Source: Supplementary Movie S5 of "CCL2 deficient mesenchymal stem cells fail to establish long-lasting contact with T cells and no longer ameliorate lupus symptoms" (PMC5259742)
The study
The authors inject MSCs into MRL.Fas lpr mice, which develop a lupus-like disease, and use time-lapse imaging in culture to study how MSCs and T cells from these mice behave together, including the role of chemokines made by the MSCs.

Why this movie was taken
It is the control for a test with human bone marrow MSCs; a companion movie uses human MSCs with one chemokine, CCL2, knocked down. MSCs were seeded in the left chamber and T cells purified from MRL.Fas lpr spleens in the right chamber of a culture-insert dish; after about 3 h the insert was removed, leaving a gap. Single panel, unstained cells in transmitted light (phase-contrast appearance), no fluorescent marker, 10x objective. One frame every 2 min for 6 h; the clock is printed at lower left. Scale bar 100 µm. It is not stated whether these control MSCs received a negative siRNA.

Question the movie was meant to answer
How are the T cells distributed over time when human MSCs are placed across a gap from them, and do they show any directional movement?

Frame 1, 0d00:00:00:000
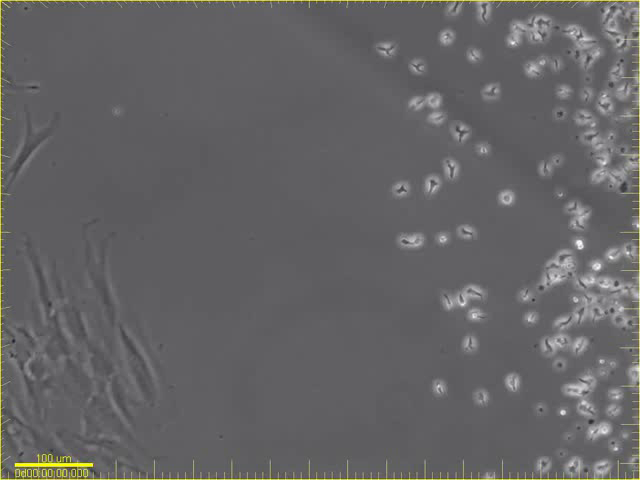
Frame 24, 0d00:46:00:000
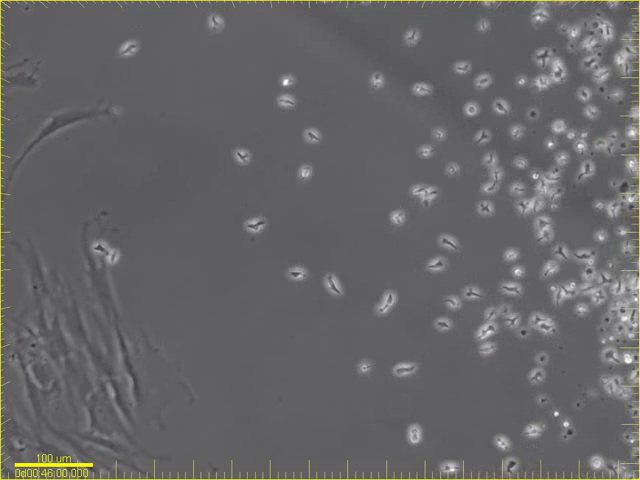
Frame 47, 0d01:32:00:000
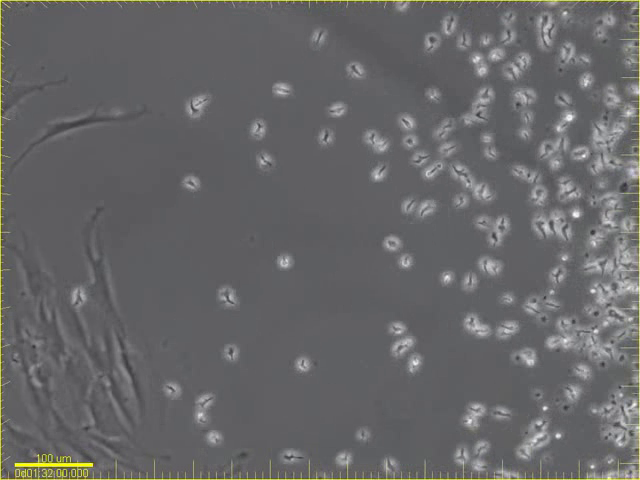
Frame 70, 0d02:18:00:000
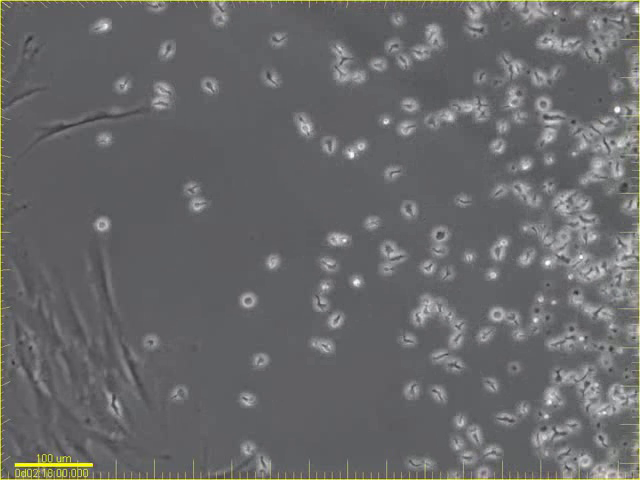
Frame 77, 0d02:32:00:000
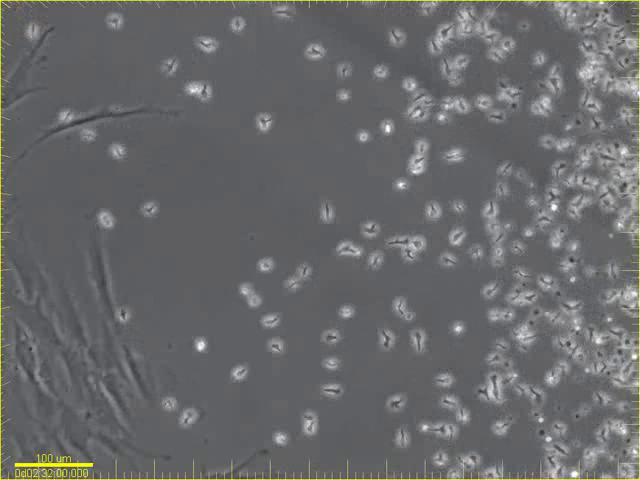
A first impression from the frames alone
The first T cells take straight, fast, near-parallel runs that end on MSC processes, unlike the later wandering. Seen: two leaders stay a few tens of micrometres apart in the sampled frames, advance at roughly 10 µm/min, and meet on the same MSC process by about 38-40 min. Another early leader reaches the separate MSC's tip at about the same time. The field-wide behaviour later is slower (6-7 µm/min) and turning, with little net component beside the MSCs. Inference: directional sensing may be strongest just after insert removal, while a factor gradient is steep, and then fade through gradient flattening, receptor desensitisation or T-cell arrival. Release from crowding, or simply watching the fastest cells, would look similar. Averaging over six hours would hide such an early phase.

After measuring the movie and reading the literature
Two fast T cells, not an early phase
Two T cells run fast and almost straight across the gap in the first 40 minutes, but without those two the early T cells are no faster and no more strongly directed than later ones; paths do grow more winding, gradually over six hours and only partly because of crowding.

The test that would decide this, a T-cell edge facing a gap with no MSCs, is not among the paper's movies, so what causes any leftward bias stays untested.

Two of 39 early in-gap T cells really do race across: 423 and 331 µm leftward in 36 minutes, at 12-13 µm/min, straightness 0.93 and 0.80. They meet on one MSC process at about 40 minutes, and a third cell touches the separate MSC's tip at about 34-40 minutes. At least two of those three then leave, and another straight early cell runs parallel to the gap. Sliding the two leaders' paths vertically, 54 of 73 and 26 of 65 positions still strike MSCs, so their arrival is not evidence of aiming.

Without these two there is little sign of an early phase. Mean speed is 8.4 µm/min in the first half hour and 8.3 in the last hour. The remaining 37 tracks drift toward the MSCs at +1.04 µm/min [0.06,1.94] in frames 1-19, only +0.28 [-0.87,1.47] above frames 20-60. The CCL2-knockdown movie has a similar early value, +0.73.

Paths do become more winding, and crowding is only part of it. Beyond 45 µm from any neighbour, turning cosine holds at 0.76, 0.74 and 0.76 for four hours, then reads 0.52 from 25 steps. At 30-45 µm it falls from 0.67 to 0.45. Adjusted for spacing and local count it declines by 0.034 per hour [-0.044,-0.023], with or without the leaders, while the knockdown movie shows no trend. That is gradual, not an early burst, and rests on one movie per condition; identity swaps among dense cells could produce some of it.

Other evidence against my reading: the leftward pair beats a post hoc rotation null (P=0.02, 15 tracks), and the longest early displacements exceed later ones (95th percentile 274 v 164-203 µm).

The best explanation is that the first arrivals were the fast, persistent cells that happened to head left. Faster isolated tracks turn less here (rho 0.24, 238 tracks), as in PMC7237209, and the source paper's Fig. 6b contains cells at 10-15 µm/min.

Fig. S3 plots this experiment as hourly counts (n=2), with control and knockdown about equal at 1 hour. I found no time-resolved persistence in the paper. The finding scores low.

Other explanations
(1) Guidance strongest at insert removal, then fading (0.1). Missing first: no MSC-free gap. For: early bias with leaders, P=0.02 pair test. Against: early-minus-later differences include zero, near zero without the leaders; bias is +0.4, +0.3, then +1.2, +1.3 in successive windows to 3 h, not a fade.
(2) Gradual loss of persistence over hours (0.35 that it is real motion and not tracking error; not an early phase). For: matched bins and regression in S5, absent in S6. Against: one movie each; swaps in dense regions lower cosine; beyond 45 µm it is flat for 4 h.
(3) Spreading from a dense edge as the source of bias (0.4 as contributor; overlaps the best explanation). For: CCL2-KD S6 has a similar early value, +0.73 [0.00 to 0.05,1.3 to 1.4], close to S5 without leaders. Against: S4 shows none.
(4) Flow or stage drift (<0.03): speck and MSCs do not move with the cells, and early cells go in several directions.
(5) Pair coordination (0.05): one pair; dx fluctuations uncorrelated.
(6) Targeting of MSC processes (0.05). Tested for the 2 leaders by sliding each real path vertically: 54 of 73 positions hit MSC area for L1, 26 of 65 for L2. Both hitting is unremarkable. The MSC mask wrongly includes a strip at the top edge and the speck, so these chances are somewhat high. The tip visitor was not tested.

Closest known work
Nearest: PMC7237209 (passages opened): T-cell speed varies among cells for hours and faster cells turn less (zebrafish, with mouse data re-analysed). Same: speed-persistence link and outlying fast cells. Differs: in vivo, no MSC gap. Left as new: at most a gradual persistence loss in one movie.
PMC5259742 (source, passages opened): net T-cell accumulation; random initial contacts in its mixed-cell assay; no time-resolved persistence.
PMC9084912 (passages opened): density alters speed and persistence in one breast-cancer line, upward with density, opposite in sign to here.
PMC10562802 (passages opened): naive human T cells, long-distance chemotaxis to CCL21, only transient polarisation to serum; different attractant and setup.
PMC9395945 (search result only): title ties a stable chemokine gradient to dendritic-cell persistence; not read.

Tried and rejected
Early speed phase: rejected. Early bias stronger than later: not supported; intervals include zero. My own earlier reading that crowding alone explains the loss of straightness: rejected, because matched bins below 45 µm and the regression still fall with time. Front-five cells: early +5.5 µm/min, but 11 tracks including both leaders and selected for being leftmost, so not used. Rotation null: post hoc, 15 tracks. Sliding-path hit test: unremarkable for both leaders. S1-S3 early windows dropped. Not run: MSC-free gap (none exists), manual check of dense-region links, tip test for the third cell, matched-spacing analysis of S4.

